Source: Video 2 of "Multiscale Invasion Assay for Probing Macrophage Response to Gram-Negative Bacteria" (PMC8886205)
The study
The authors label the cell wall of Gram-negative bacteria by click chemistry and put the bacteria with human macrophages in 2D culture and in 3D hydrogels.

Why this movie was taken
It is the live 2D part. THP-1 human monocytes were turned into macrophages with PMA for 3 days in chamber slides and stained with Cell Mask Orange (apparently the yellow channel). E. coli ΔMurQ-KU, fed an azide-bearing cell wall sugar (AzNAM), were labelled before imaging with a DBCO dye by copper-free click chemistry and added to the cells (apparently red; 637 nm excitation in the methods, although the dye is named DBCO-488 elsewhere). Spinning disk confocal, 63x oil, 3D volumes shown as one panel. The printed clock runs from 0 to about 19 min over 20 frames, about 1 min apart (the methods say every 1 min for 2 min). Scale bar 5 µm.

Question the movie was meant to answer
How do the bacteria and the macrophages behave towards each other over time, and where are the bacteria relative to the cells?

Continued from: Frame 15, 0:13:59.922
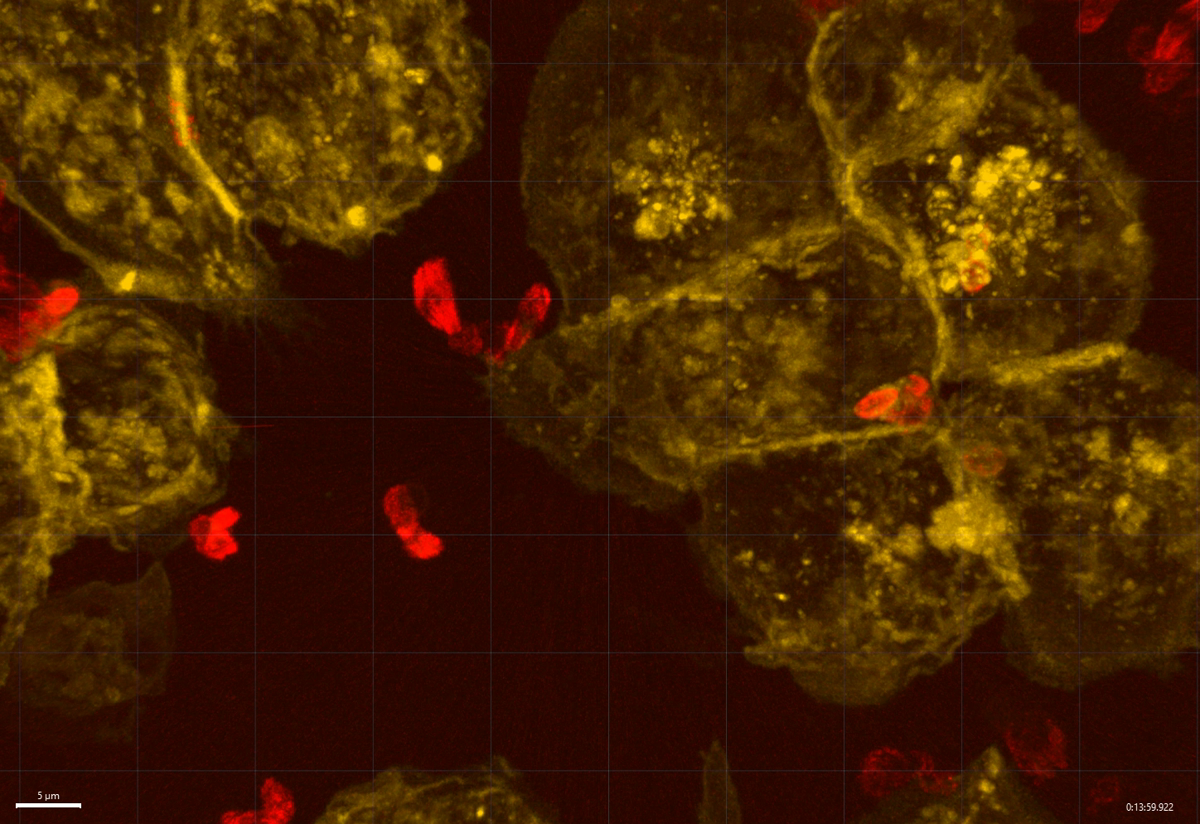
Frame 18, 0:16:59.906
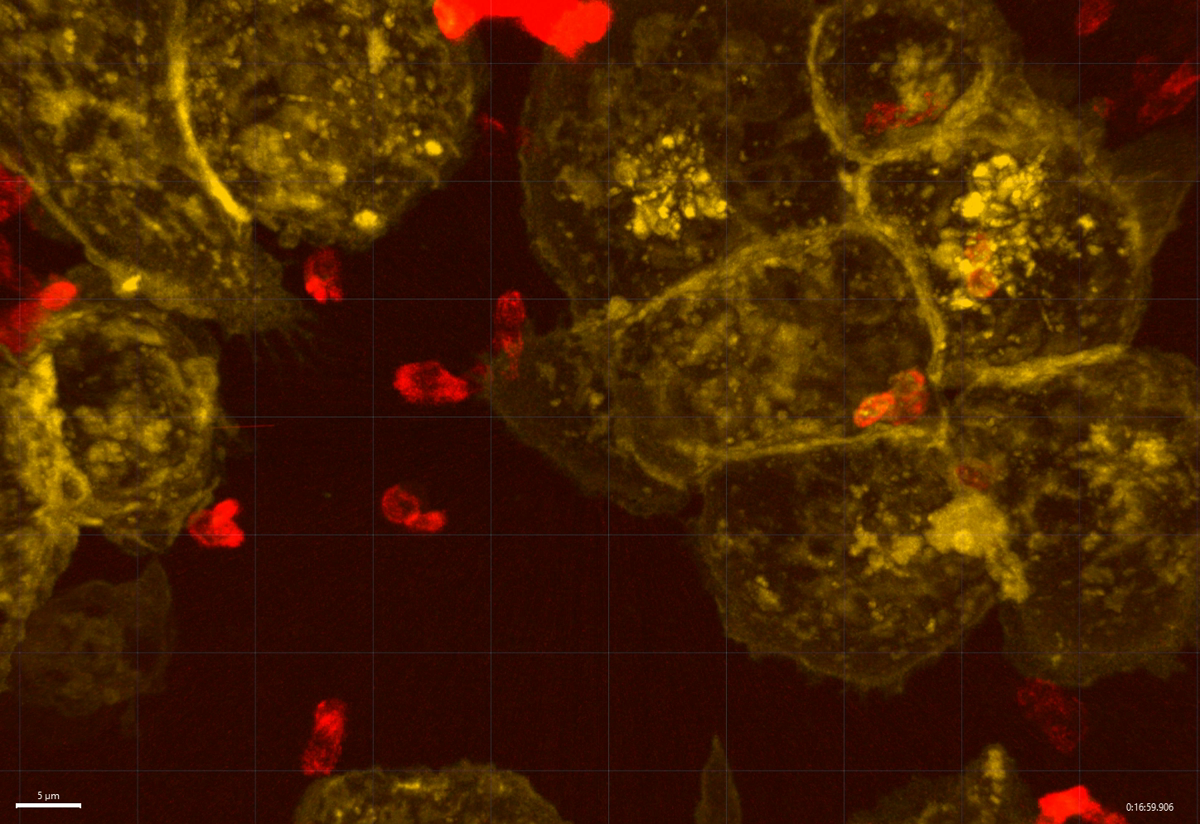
The macrophages now show their clearest sign of enclosure: a CellMask ring closes, in this view, around the lowest E. coli at the junction. In the first two minutes the ring runs all the way round a dark core holding the dim bacterium; in the third it is fainter but still traceable, as the bacterium creeps about 1 µm toward the membrane-rich mass. The ring could be a phagosome or a deep cup in the right-hand macrophage, or a pocket between the two neighbours. The upper junction bacteria stay together within the central macrophage's outline, dotted with bright membrane.

The E. coli pair moves no more than about 0.5 µm while vesicles shift around it. CellMask briefly borders most of its inner bacterium, which again favours a retained phagosome, and its wall signal barely falls.

The linked chain is now anchored at the lobe of the central macrophage. Its free arm swings about 7 µm over two minutes and then stops, while its hinge stays near the lobe's tip. That suggests adhesion at one point, not engulfment.

The filopodial fan again fails to capture: bacteria over it at the first minute lie at its edge by the second and just outside by the third.

In the last minute a large, unresolved bacterial clump appears beside the upper macrophages, probably having drifted in. Cell borders become smooth rings in several macrophages as filopodia fade, so focal drift is likelier than coordinated rounding.

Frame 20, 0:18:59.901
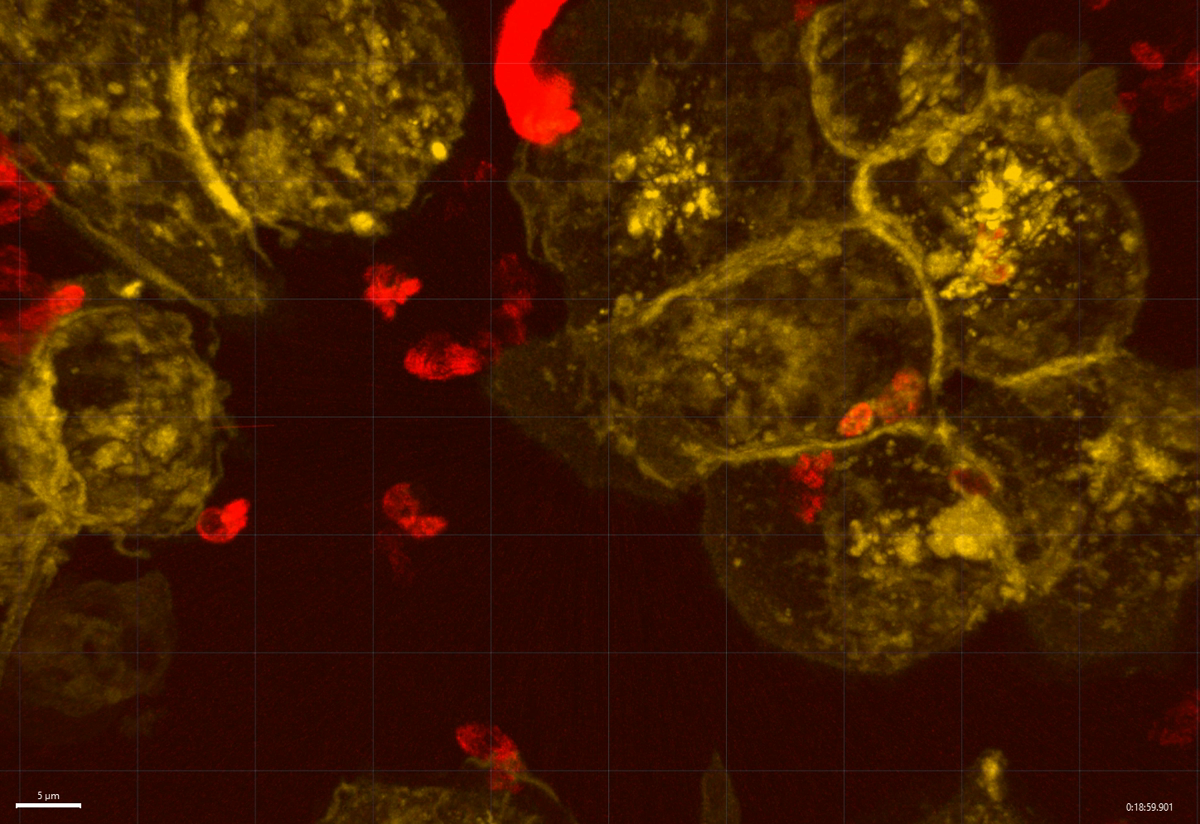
The macrophages end the movie still holding few of the E. coli they have met, but one is now plainly ringed by membrane. The lowest junction bacterium lies in a lens-shaped pocket with a bright CellMask edge on every side, in both minutes. The edge joins the border between the two neighbours, so the pocket could be a phagosome or cup, or a space where their membranes part around the bacterium.

The upper junction bacteria string out just inside the central macrophage's border, the leading one sliding about 1.5 µm along it before easing back. Each minute CellMask is brighter over that bacterium than beside it, so membrane probably covers it.

The pair among the upper right-hand macrophage's vesicles stays within about 1 µm, while vesicles increasingly interrupt its wall signal. That fits a phagosome among endosomes and lysosomes, but digestion is not shown. The flank bacteria also remain, and the chain wobbles around its hinge.

Other encounters stay brief. A small bacterial group touches the upper left macrophage, then is about 6 µm away a minute later, if it is the same group. Another bacterium newly overlies the lower macrophage, too recently to count as caught.

At the bottom macrophage, a thin, curved membrane strand now crosses a bacterium just outside the margin, possibly a filopodial contact or ruffle edge. Smooth, rounded lobes outside the upper right-hand macrophage may be blebs or changing lamellar folds, and nothing ties them to bacteria. The large clump shifts into the gap beside the upper central macrophage, without visible engulfment.

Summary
Macrophages clear bacteria by binding them, wrapping them in membrane and carrying the resulting phagosome inward to fuse with endosomes and lysosomes. Here CellMask shows macrophage membranes and wall-bound dye shows the E. coli. The well-spread macrophages barely advanced, and contact depended mostly on bacteria reaching them by drift or swimming. Most encounters were brief: bacteria among the filopodia (0 min) or overlying the lower right macrophage (9 min) had gone within a minute or two. A few were held. One end-to-end pair stayed at a macrophage junction until about 4 min, moved about 5 µm to a neighbour's vesicle cluster by 6 min, and remained there until 19 min. Its wall signal fell by more than half after 4 min, most of it by 12 min. Its neighbours did not all stay put: the upper ones moved about 6 µm off the junction, inside the central macrophage's outline, while the lowest stayed and was ringed by CellMask from 15 min, most clearly at 15, 18 and 19 min. A linked chain swung across the gap by 14 min and became anchored at one macrophage's lobe. Vesicles rearranged throughout. Filopodia repeatedly faded and returned in several cells together, probably through focal drift.

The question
The movie answers this partly. It clearly shows that contact is common but usually temporary, and that few bacteria are retained: compare 0, 2, 9, 14 and 19 min. Bacteria occupy open gaps, macrophage margins, junctions and positions overlying cells. Held and visiting bacteria also differ in membrane: CellMask is brighter over several held bacteria than in the cell beside them, but not over those that merely pass across a cell. Two candidates for uptake stand out. The pair leaves the junction between 4 and 6 min and stays among vesicles, its inner member partly bordered by membrane around 13 to 15 min. The lowest junction bacterium gains a rim that looks closed. Enclosure of some bacteria is therefore likely, but this single 3D view cannot tell a sealed phagosome from a cup or a pocket between cells, and digestion is not proven.

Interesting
The pair moved inward at nearly 4 µm in one minute, then stopped. Bead phagosomes in other macrophages average about 2 µm per minute, similar to retrograde actin flow (PMC5719076), and lamellipodial flow in other cells reaches 7 µm per minute (PMC2535565), so speed does not identify the motor. I am moderately confident of uptake. Its wall signal roughly halved between 6 and 19 min while bacteria on another macrophage's flank lost about a quarter, so bleaching alone is not enough; masking by vesicles, depth, or wall breakdown remain. Orthogonal sections, an outside-only quencher or antibody, a pH-sensitive dye and nocodazole would test these.

Macrophage junctions retained bacteria throughout, and one became ringed there, whereas a filopodial fan repeatedly failed to hold any. Junctions could trap bacteria physically or adhesively, giving the cells time to wrap them. Retention is clear, its cause uncertain. Fixed beads, non-adhesive mutants and isolated macrophages would separate the explanations.

Some E. coli moved as linked chains, one pivoting on a macrophage lobe. Incomplete division, perhaps linked to altered wall metabolism or labelling, or sticky surfaces could explain this, and chain length might hinder engulfment. Linkage is fairly certain, its cause a guess. Compare unlabelled and wild-type cells with a septum stain, then measure uptake by chain length.

